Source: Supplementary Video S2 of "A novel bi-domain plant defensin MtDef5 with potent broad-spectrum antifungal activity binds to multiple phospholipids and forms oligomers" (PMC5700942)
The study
The authors characterise MtDef5, a two-domain defensin peptide from the legume Medicago truncatula, and examine how it acts on filamentous fungi, including Fusarium graminearum and Neurospora crassa.

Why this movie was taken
It is the N. crassa member of a pair of live-imaging movies, one per fungus, made with fluorescently tagged peptide. N. crassa cells are treated with DyLight550-labelled MtDef5 (shown red; 1.5 µM according to the paper's matching figure) and co-stained with the membrane-selective dye FM4-64 (shown green; 5 µM). Where red and green overlap the display can look yellow. Fluorescence is overlaid on a grey transmitted-light image. Confocal time-lapse, single panel, with plain grey side borders. The stated duration is 2 h 30 min; the interval is not stated for this movie. A clock is printed under the 4 µm scale bar, at lower right. The last frame is black apart from the bar and clock, so it carries no image data.

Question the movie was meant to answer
Where are the labelled peptide and the membrane dye on or in the cells over time, and does the appearance of the cells change?

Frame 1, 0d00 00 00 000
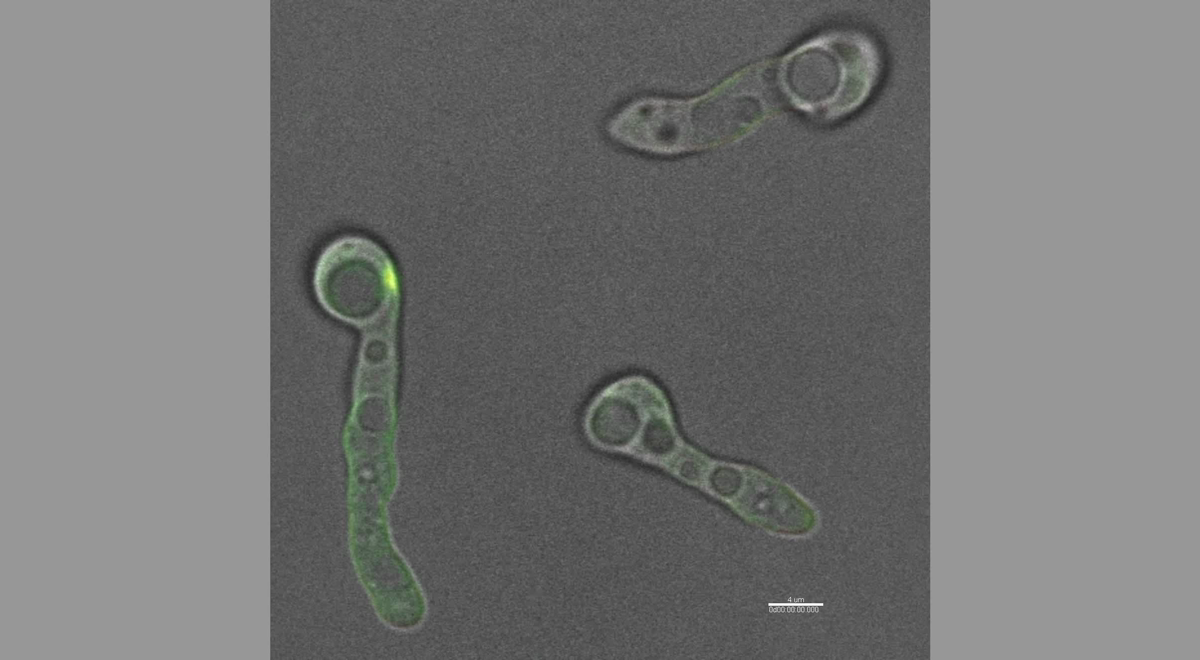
Three *Neurospora crassa* germlings are being filmed, each a rounded conidium that has sent out one germ tube. Such a tube normally extends at its tip: turgor pushes on the yielding wall while secretory vesicles deliver new membrane and wall enzymes, and endocytosis retrieves membrane just behind. FM4-64 inserts into the plasma membrane and, in living fungi, enters by endocytosis, reaching endosomes and then vacuole membranes. MtDef5 is a defensin; other cationic defensins bind wall components or anionic phospholipids, and some permeabilise the membrane or enter the cell. The experiment asks whether MtDef5 stays at the surface or gets inside, and what then becomes of the cell.

At clock zero the cells look structurally intact, with smooth outlines and sharply bounded round compartments, probably vacuoles, in conidia and tubes. FM4-64 marks the longest germling most, along its distal tube and faintly inside, so some uptake may precede the first frame. MtDef5 is still sparse: it overlaps FM4-64 strongly in one patch on that germling's conidium, near the tube's base, with weaker traces along the edges of the other two tubes. The patch is probably a local binding site, perhaps a first point of entry, but one frame cannot show penetration. Nor can it show whether the tips are growing.

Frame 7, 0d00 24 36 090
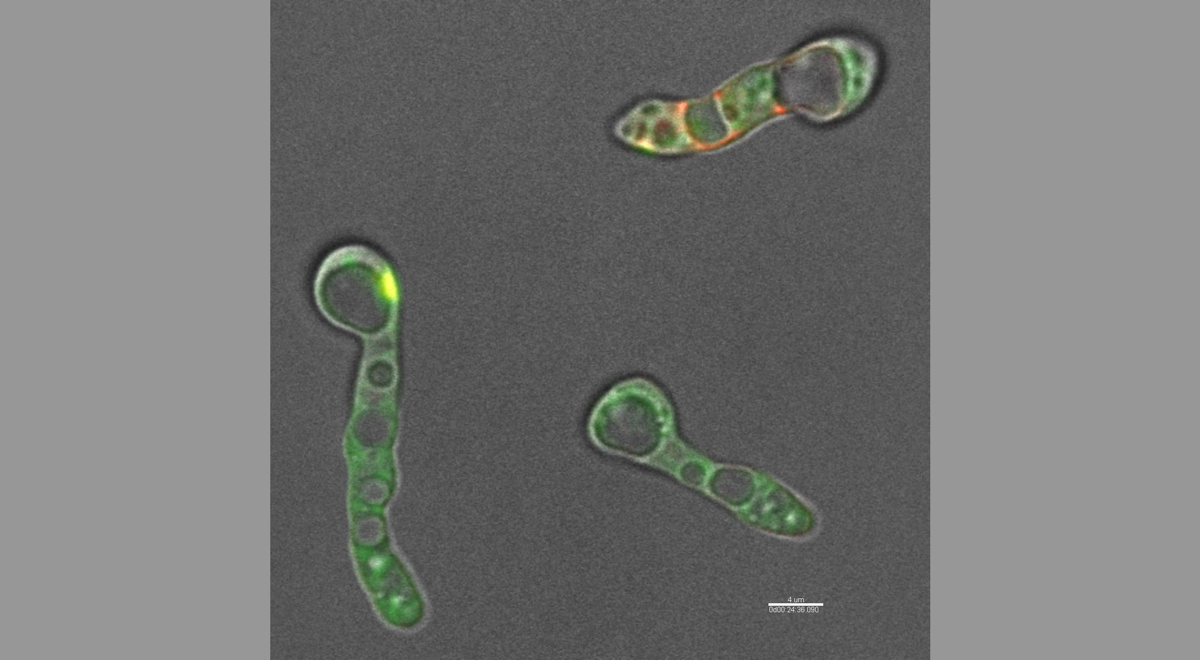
The germlings now diverge: all three take up FM4-64, but only one also takes MtDef5 inside. In the germling that began with only faint edge traces, MtDef5 appears by seven minutes, then builds up along the cell edge, around the tube's large vacuole and in round bodies near the tip. FM4-64 spreads through its cytoplasm at the same time, the cytoplasm turns granular, the tip draws back slightly and the conidial vacuole swells into the neck. This suggests failing control of membranes and water, probably with permeabilisation, although endocytosis could also carry peptide inward. Granulation has also been reported in hyphae entered by the tobacco defensin NaD1 (PMC6271847).

In the other two, FM4-64 brightens throughout the cytoplasm, and vacuoles enlarge or newly appear in the tubes, which looks like stress. One conidium's two vacuoles become one, perhaps by fusion. Neither tip advances measurably in 24 minutes, so growth seems stalled, though no untreated cell is shown. The conidial patch brightens and thickens but does not feed label into the rest of the cell, which weakens my idea that it was an entry point.

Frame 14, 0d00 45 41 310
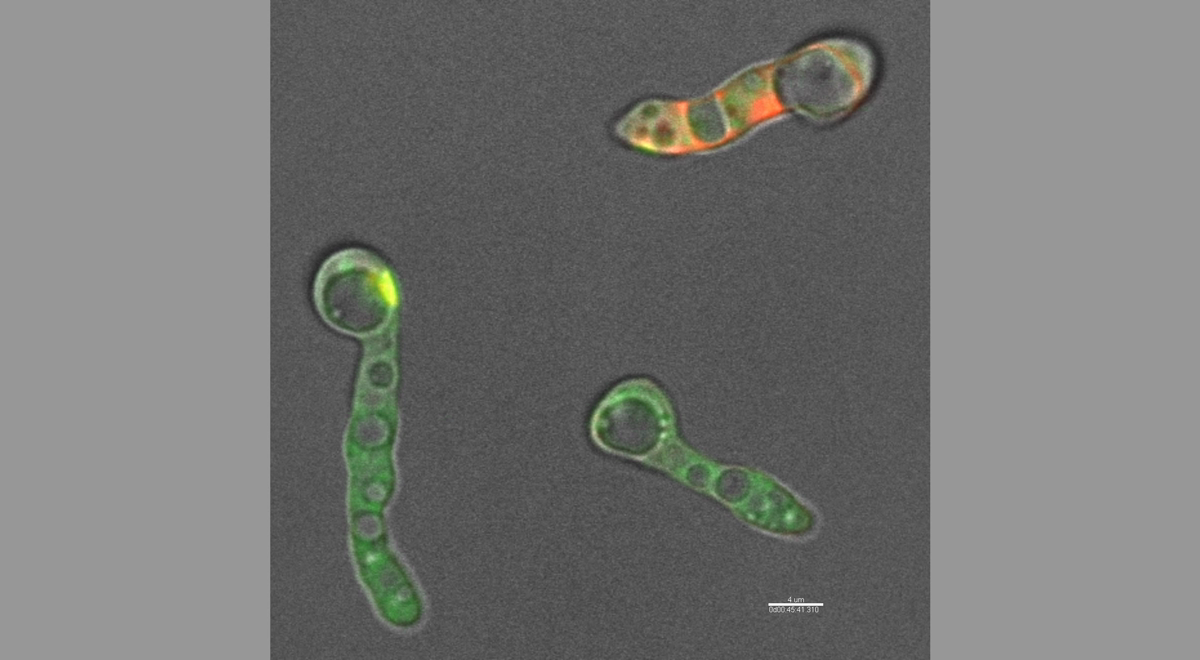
MtDef5 goes on accumulating in the affected germling, but patchily, so entry is advanced without being complete. A band appears in the conidium, between the vacuole and the far wall, within the first few minutes. Dense label then builds up in the neck beside the conidial vacuole and around the tube's large vacuole, while much of the mid-tube and tip cytoplasm stays only moderately labelled. Such unevenness would follow if the cationic peptide binds anionic lipids or other internal targets close to where it enters, though membrane leaking at separate sites would look similar. The large vacuoles still largely exclude MtDef5, so their membranes probably act as barriers. FM4-64 in the conidium's far-end cytoplasm dims by about a fifth and looks less granular, perhaps an early sign of disorganisation there, while the wall keeps the cell's outline.

The other two germlings still largely exclude MtDef5 and do not grow. In the longest, the thickening conidial patch now extends slightly inward, so slow local entry there is possible again. A particle shifts within that conidium's vacuole, probably drifting in its fluid interior.

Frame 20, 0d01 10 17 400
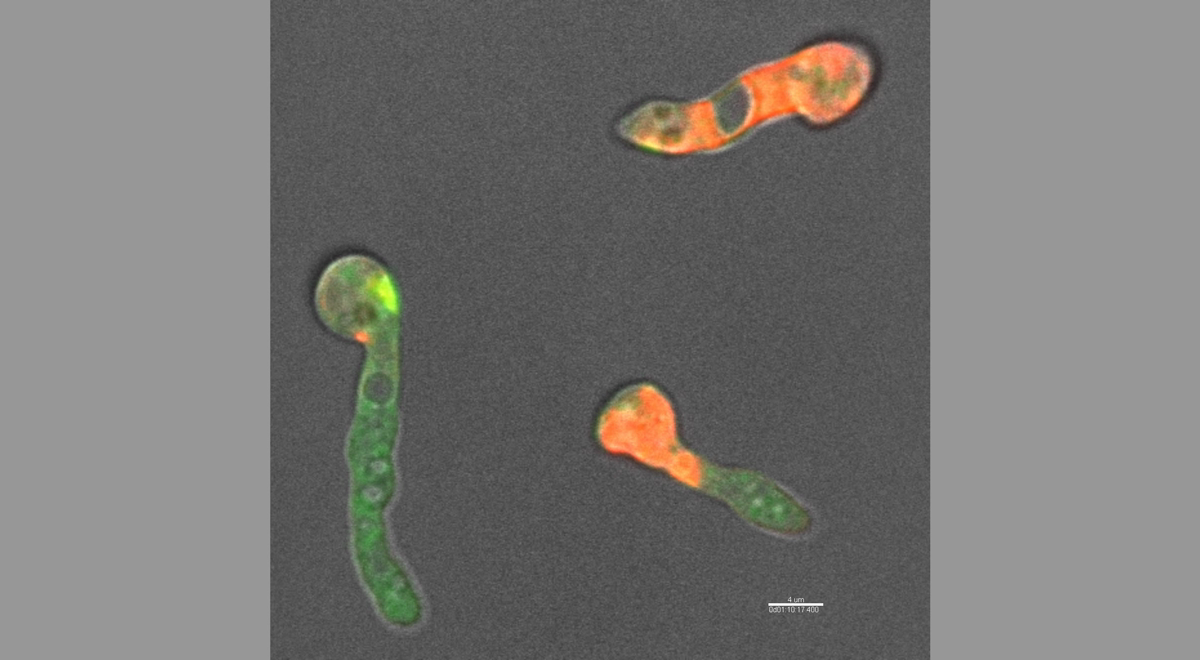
The large conidial vacuoles collapse in all three germlings, and the tube contents slide toward the conidium as they go. In the first-invaded and shortest germlings this happens within one seven-minute step, and in the longest during the next. Tube vacuoles shift about 2 µm in the first two. In the longest they keep their order but shift from about 4.5 µm near the neck to 1 µm near the tip. The graded pull and slight conidial shrinkage suggest that vacuolar fluid leaves the cell and cytoplasm is drawn in to replace it. Rupture of the vacuole, spilling acid and hydrolases, is another possibility and could hasten death.

MtDef5 entry follows at different speeds. In the germling invaded first, label nearly doubles as the vacuole disappears and fills most of the conidium, although the tube's large vacuole still excludes it. The shortest loses its vacuole with little label; then, seven minutes later, MtDef5 floods part of the conidium, spreads through it and enters the tube base, stopping at a sharp boundary. A septum or clogged cytoplasm might hold it there. The longest germling's conidium turns granular and only weakly labelled, its displaced tube vacuoles begin to shrink, and MtDef5 finally concentrates at the neck, away from the original patch.

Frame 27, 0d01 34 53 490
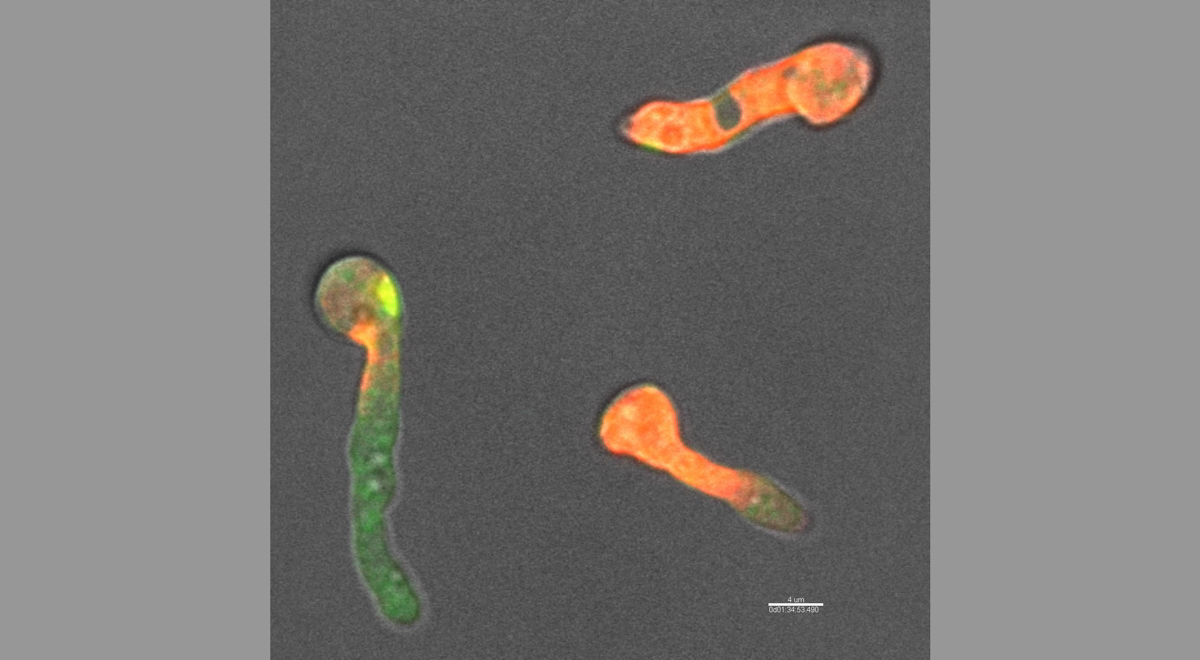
MtDef5 now advances along the tubes as a slow front, which suggests that internal binding limits its spread. In the shortest germling, it fills the rest of the conidium and moves roughly 2 µm past the earlier tube boundary within seven minutes, then slows, leaving the tip mostly unlabelled. A free peptide this small should cross that distance in seconds, so MtDef5 is probably captured by cytoplasmic targets until they saturate, or admitted as successive stretches of membrane fail. The moving, now blurred boundary makes my septum idea less likely.

The longest germling loses the large tube vacuole nearest its neck before strong label arrives there, again placing vacuole failure ahead of bulk entry. MtDef5 then extends from the neck down one side of the tube, while the original patch barely changes and so looks like an unlikely source. In the germling invaded first, peptide fills most of the tip within seven minutes and nearly all of it by 1 h 28 min. Round bodies there that had stayed dark, probably small vacuoles, take up label in the same step. Its last large vacuole shrinks yet still largely excludes peptide, so the vacuole membranes of one cell fail at different times.

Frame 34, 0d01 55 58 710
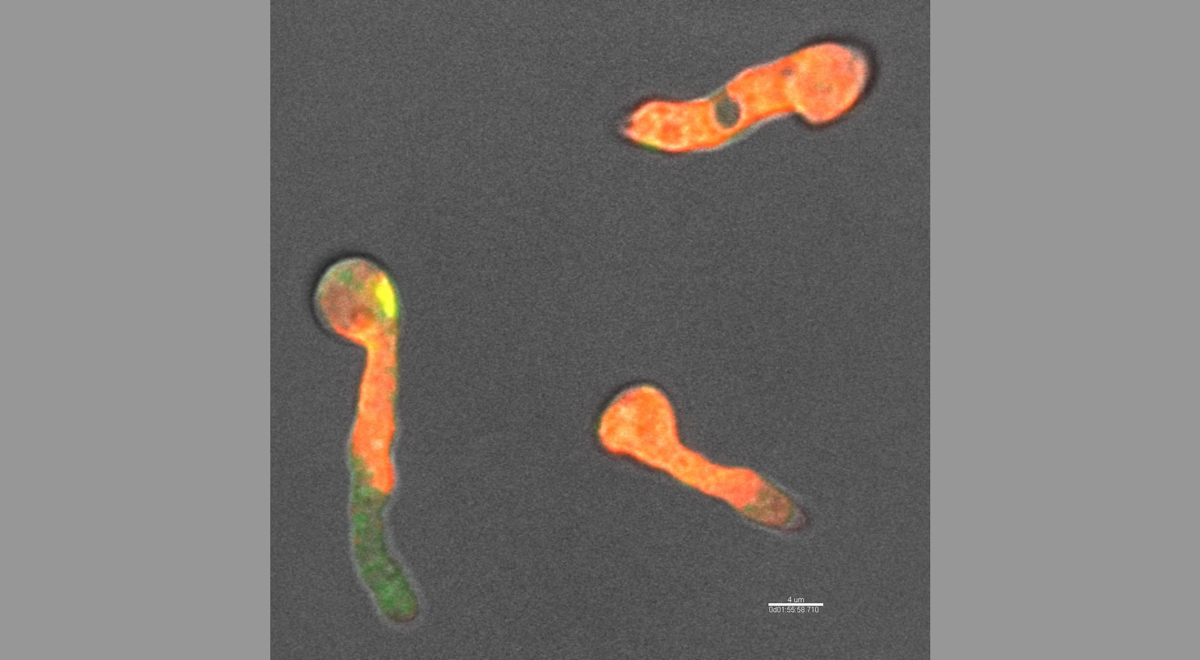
MtDef5 now fills the near half of the longest germling's tube, but not as a single even front. A weak, granular patch of label first appears about 2 to 3 µm beyond the earlier limit, and it turns dense while part of the tube nearer the neck is still unfilled. That order favours local membrane failure or uneven internal binding over simple spread from the neck. The leading edge then slows, following one side of the tube. Beyond it, FM4-64 dims and sparse MtDef5 specks appear, so the distal cytoplasm is probably already damaged. The conidium, though next to the flooded neck, remains weakly labelled.

In the shortest germling, the dense label advances another 1 to 2 µm, and the cytoplasm draws back slightly from the tip wall, probably through water loss. In the germling invaded first, MtDef5 seeps into the conidium's remaining FM4-64-rich islands, whose FM4-64 signal does not fall, so the peptide joins the stained membranes there and need not displace them. The rounded tube vacuole still largely excludes it, so that membrane remains a barrier.

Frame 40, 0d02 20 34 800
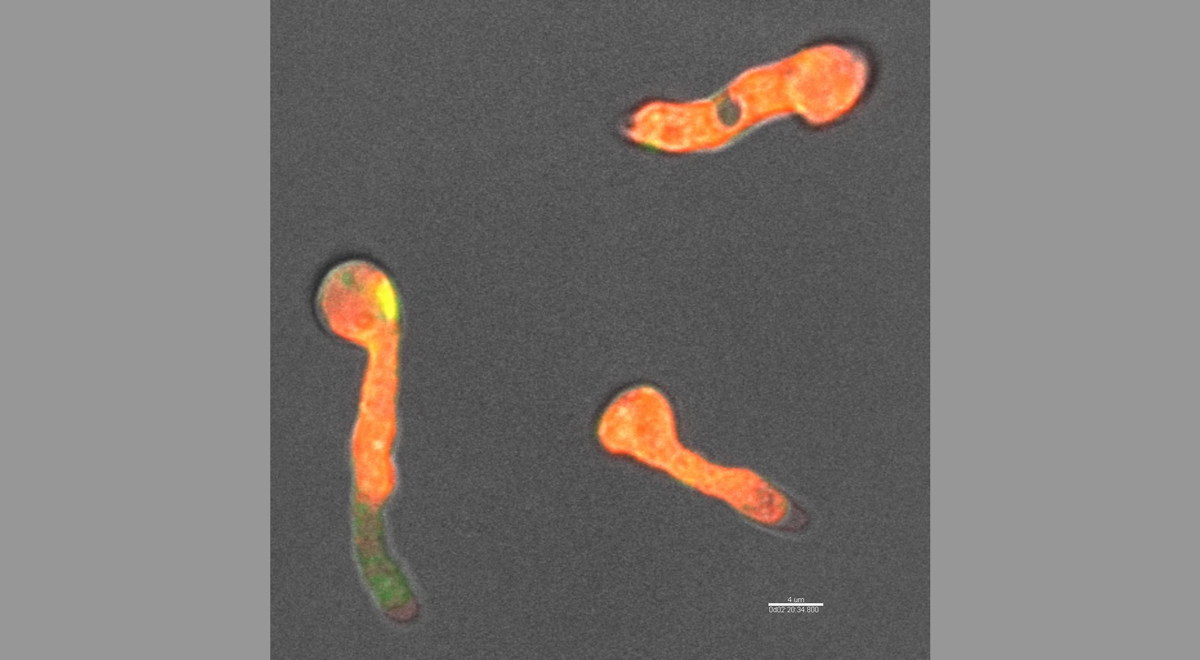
MtDef5 keeps loading the last poorly labelled cytoplasm, but slowly, as expected if binding sites are filling up in cells already dead or dying. In the longest germling, peptide fills the side of the tube it had bypassed, mostly within the first 15 minutes, so the lopsided edge becomes nearly straight and then creeps forward only about 1 µm in all. Beyond it, weak MtDef5 label rises along the whole distal cytoplasm while FM4-64 fades there. The FM4-64-stained cytoplasm also draws back from the tip wall by about 1 µm. The space it leaves holds weak MtDef5 and no FM4-64, so this tip signal probably marks peptide at the wall or in the vacated gap, and gives little support for a separate entry into tip cytoplasm. The conidium gradually gains label while the original patch stays put.

In the shortest germling, granular label near the tip thickens in place, and the labelled cytoplasm now ends well short of the tip wall. The rigid wall keeps its shape around contents that have probably lost water and turgor. The germling invaded first changes little: its tube vacuole shrinks by roughly a quarter yet still largely excludes peptide, so that membrane has outlasted the others as a barrier.

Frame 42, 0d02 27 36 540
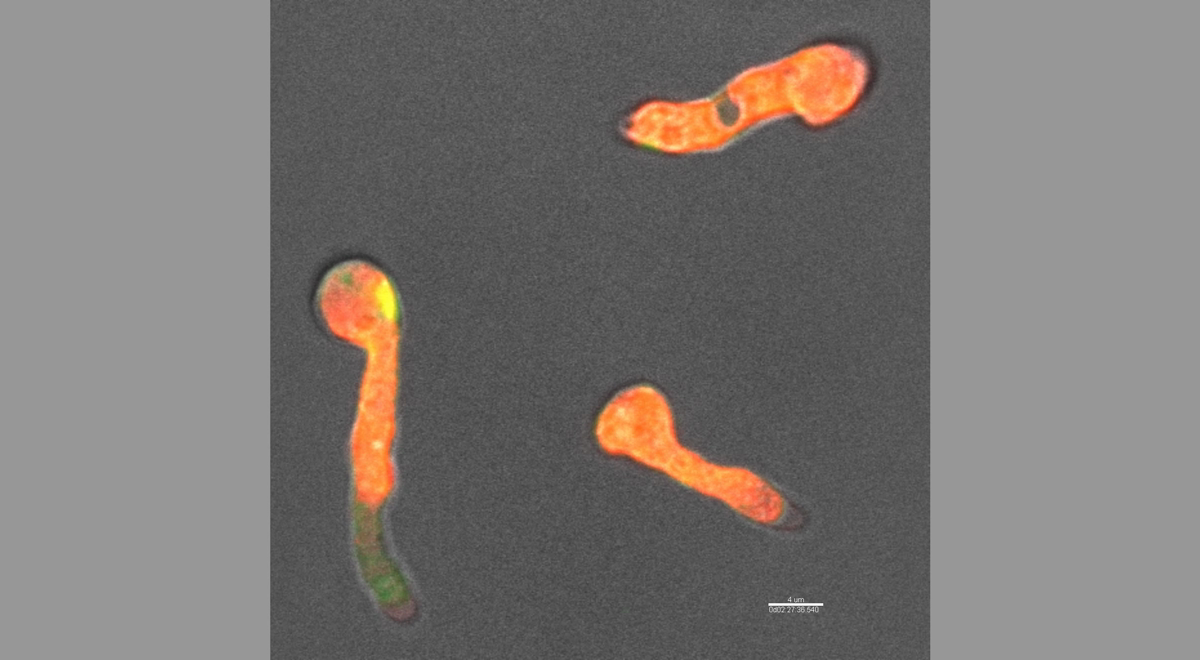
The germlings have nearly reached a standstill, as expected of dead or dying cells whose accessible binding sites are almost filled. Over these seven minutes, MtDef5 rises slightly in the longest germling's conidium, but its front in the tube does not measurably advance. Beyond that front, MtDef5 label stays weak, and FM4-64 fades a little more, surviving mainly in a patch near the tip, so the distal membranes are probably still breaking down or losing dye, although bleaching could contribute. Dense filling with MtDef5 has therefore not been needed for this region to deteriorate.

In the shortest germling, label evens out near the tip, while the wall beyond the retracted cytoplasm looks emptier. The first-invaded germling's tube vacuole still largely excludes peptide, though its outline is less round, perhaps because it is losing water.

No tip has visibly resumed growth. Across the movie, vacuole collapse before bulk entry in two germlings suggests that MtDef5 injures cells before flooding them, but without untreated cells, dye or light damage cannot be excluded.

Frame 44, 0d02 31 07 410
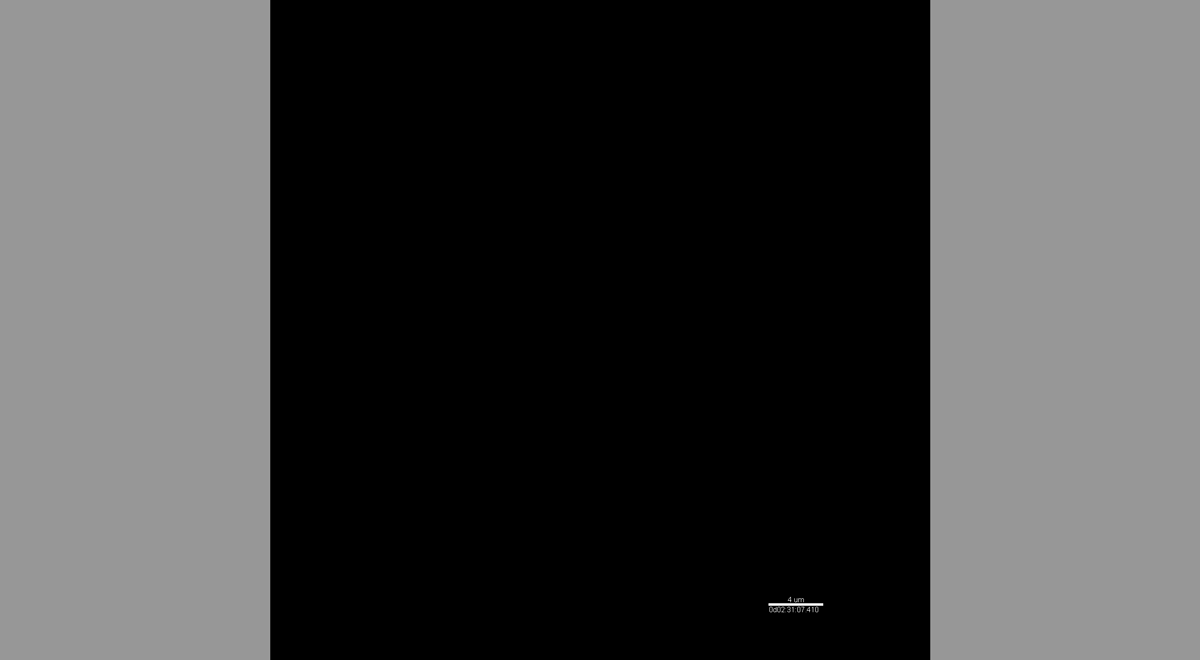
The germlings cannot be followed over these last three and a half minutes, because the final frame carries no image data, and even the transmitted-light background is missing. The loss of signal therefore does not mean that the cells lysed or released MtDef5 or FM4-64.

Their last visible state, at 2 h 27 min, stands as the endpoint. MtDef5 fills most of the cytoplasm of all three germlings, but not the distal tube of the longest one or the remaining tube vacuole of the first invaded. The walls still hold the cells' outlines around shrunken, granular contents, which fits lost turgor and probably death, although the movie includes no viability or regrowth test.

One earlier inference needs softening: vacuole collapse came before visible bulk entry in two germlings, but a small, undetected amount of MtDef5 could already have been inside, so injury purely from the surface is not established.

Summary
*N. crassa* germlings depend on plasma and vacuole membranes to hold turgor and separate their compartments. All three lose this control during treatment, at different times, and no tip measurably extends. FM4-64 spreads into all three from the start. In the first invaded, MtDef5 is inside by 7 min and accumulates patchily until 46 min. The other two largely exclude it until then, and their vacuoles enlarge or newly form, which looks like stress.

Between 46 and 60 min the large conidial vacuoles collapse in all three, and tube vacuoles and cytoplasm slide toward the conidium by up to about 4.5 µm, probably because vacuolar fluid is lost and cytoplasm is drawn in. MtDef5 nearly doubles in the first germling as its vacuole goes, floods the shortest one's conidium seven minutes after collapse, and concentrates at the longest one's neck by 70 min. It then advances slowly along the tubes, probably because internal targets capture it or because stretches of membrane fail in turn. By 2 h 20 min it fills most cytoplasm, but only weakly labels the longest germling's distal tube. Contents shrink inside walls that keep their shape, which fits lost turgor and probable death. The last usable frame is at 2 h 27 min.

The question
The movie answers this clearly for visible location and appearance, but only partly for mechanism. At clock zero, FM4-64 marks cell edges and some cytoplasm, while MtDef5 is limited to one conidial patch and faint edge traces. At 46 min, MtDef5 is dense in parts of one germling's cytoplasm but not in its large vacuoles, and FM4-64 pervades all three. At 1 h 35 min and 2 h 20 min, MtDef5 progressively fills the cytoplasm, most large vacuoles are gone and contents have shrunk. Where MtDef5 is dense, FM4-64 signal also rises, which may be dye reaching internal membranes or overlap between the two channels. The movie does not separate permeabilisation from endocytosis, resolve which organelles bind peptide, or prove death. Without untreated or dye-only cells, it cannot assign all the damage to MtDef5.

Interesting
1. Conidial vacuoles collapse before bulk MtDef5 entry in two germlings, and cytoplasm moves into their place. Early injury, perhaps ion and water leakage or vacuole rupture, may help kill the cell. The order is fairly certain here; the cause is not, since undetected peptide could act first. The order may not be general: in the companion *N. crassa* movie with SYTOX Green, one conidium still shows large vacuoles as label enters. Vacuole-membrane and pH reporters, with unlabelled peptide and dye-only controls, would test it.

2. MtDef5 fills tubes over tens of minutes, and a patch forms ahead of the main front in the longest germling. Internal binding or patchwise membrane failure could explain this; I am moderately confident that free diffusion alone does not. In the companion movie, without FM4-64, label also creeps along a tube over about two hours, starting near the tip, so FM4-64 is not needed for slow filling. Photobleaching recovery would measure binding, and an impermeant DNA dye or inert labelled dextran would map leakage.

3. One tube vacuole in the first-invaded germling largely excludes MtDef5 to the end, although surrounded by it, while small round bodies near that cell's tip fill. Its membrane may lack the lipids the peptide attacks, or free peptide may be depleted by cytoplasmic binding. In *F. graminearum* killed by the related defensin MtDef4, vacuoles also stayed unlabelled while dense cytoplasm was labelled (PMC3853197). Exclusion is clear here, but in one cell only. Lipid probes and isolated vacuoles exposed to MtDef5 would distinguish these.

